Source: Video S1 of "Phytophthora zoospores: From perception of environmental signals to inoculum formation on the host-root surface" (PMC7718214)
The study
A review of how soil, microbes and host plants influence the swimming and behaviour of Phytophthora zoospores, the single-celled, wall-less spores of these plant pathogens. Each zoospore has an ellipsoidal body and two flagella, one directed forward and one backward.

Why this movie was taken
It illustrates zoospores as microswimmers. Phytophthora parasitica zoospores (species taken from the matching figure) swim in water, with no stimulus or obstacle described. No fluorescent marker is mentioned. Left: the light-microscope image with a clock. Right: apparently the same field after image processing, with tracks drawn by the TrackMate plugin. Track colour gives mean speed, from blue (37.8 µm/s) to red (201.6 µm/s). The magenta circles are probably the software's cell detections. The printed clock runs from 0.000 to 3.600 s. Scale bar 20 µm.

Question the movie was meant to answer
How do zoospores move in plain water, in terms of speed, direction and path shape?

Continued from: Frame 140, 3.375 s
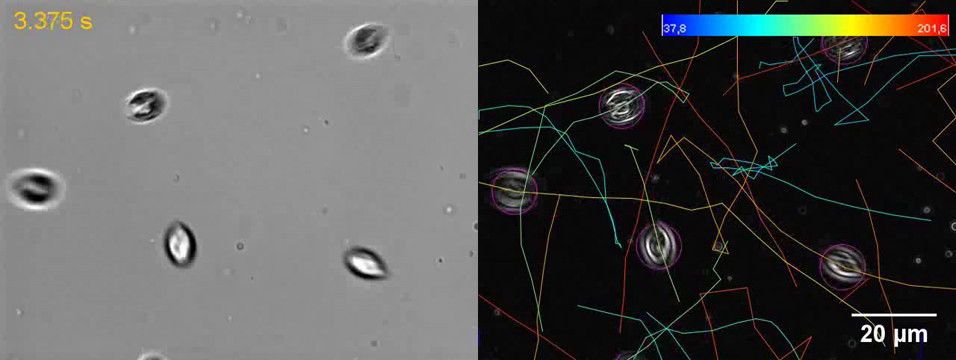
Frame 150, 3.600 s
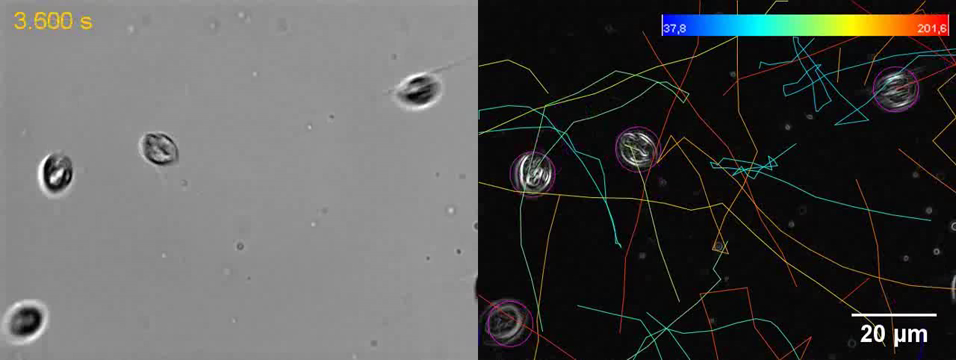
The zoospores end the recording still alternating runs, steering and abrupt stops. The one that had crossed a partner near the lower edge speeds up to about 195 µm/s, then almost halts within 0.05 s. Its outline goes round, then ovoid on a new axis, with a faint flagellum trailing along its approach path, again fitting a changed anterior beat that swings the body. My last note spoke too soon: this cell does stall, but only about 0.25 s after the crossing, so a self-timed stop seems likelier. The uppermost cell, within two body lengths, could have disturbed it, yet itself only curves by some 50° at 100–165 µm/s.

A newcomer's shorter flagellum enters the field before its body, then leads at about 180 µm/s with the long one trailing, as anterior pulling predicts. In plain water, then, these cells pair runs near 200 µm/s with gradual curves and brief reorienting stalls, and none visibly encysts.

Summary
Phytophthora zoospores are wall-less cells that swim with two flagella. The shorter one leads and the longer one trails (0.270, 2.880, 3.600 s), fitting other work in which the hairy anterior flagellum is the main motor (PMC9068220).

The cells alternate fast runs with brief stalls that set new headings. Early on, cells pivot, brake and restart within about 0.1 s (0.270–0.540 s). One makes a U-turn and recovers over 0.3 s (0.990 s), while others bend their paths without slowing (1.440 s). From 1.935 s, several stall for longer, their outlines alternating between round and ovoid as the body probably tumbles out of the imaging plane. One leaves at about 200 µm/s (2.655 s), so its stall was temporary. In that turn and in the U-turn, a straight flagellum lies still along the approach path; the departing body overtakes it and it folds back to become the long trailing flagellum. The posterior flagellum therefore seems to rest while the anterior one turns and restarts the cell.

Two cells pass nearly head-on at full speed (2.790–2.925 s). Three crowded cells slow together (3.105 s), then recover at different times (3.195–3.375 s). At 3.600 s one cell has just stalled while others swim. No cell visibly encysts or stays attached to another. The beat itself is unresolved, so the anterior flagellum's stroke in turning is inferred.

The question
The movie answers this partly. In plain water, runs commonly reach 170–210 µm/s, with peaks near 240, but stalls fall to 75 µm/s or less, so a low track mean often hides fast swimming. Across the steps that could be linked, about two-fifths are slower than 110 µm/s and the rest centre near 180, close to the published running speed of about 177 µm/s (PMC9068220). The slow share is probably inflated, because stalled cells stay in view while runners leave within about half a second. Paths are nearly straight or gently curved, broken by sharp turns and occasional reversals. I saw no shared direction, though this was not tested. Clear examples are runs at 0.270 and 1.440 s, the U-turn at 0.990 s, and stalls at 1.935–2.655 s.

Limits remain: 3.6 s of recording, images only every 0.045 s, cells leaving the field or focus, projected two-dimensional speeds, and identity swaps that create false corners (2.790–3.015 s). Run-length and turning-angle distributions therefore cannot be judged reliably. Gentle side-to-side bends of a few micrometres could be projected helices rather than steering.

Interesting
First, the straight flagellum persists while the stalled body turns (1.935–2.340 s) and is then swept back behind the cell (0.990 and 2.655 s). This marks it as a passive posterior flagellum, as high-speed work on this species describes (PMC9068220). Confidence is fairly high for these two turns, lower for the others. What the pause is for remains open: a resting flagellum could simply add drag and anchor one end. Imaging at several hundred frames per second or more, comparing turns in cells with shortened posterior flagella, would test this.

Second, recovery time varies from about 0.05 s (2.655 s) to 0.3 s (0.990 s). Thrust may return abruptly or by gradual recoordination of the beat. Confidence is low to moderate, because tilt alters projected speed. Three-dimensional tracking with flagellar imaging could separate these, and calcium imaging or buffering could test one possible control.

Third, three crowded cells slow together and a fourth brakes a body length away (3.105 s), yet head-on passers do not (2.880 s). Flow or touch may sometimes trigger stalls; zoospores are reported to tumble on hitting surfaces (PMC11554144). Chance is equally plausible here, so confidence is low. Comparing stall rates across cell densities, with three-dimensional distances and artificial flow pulses, would test this.

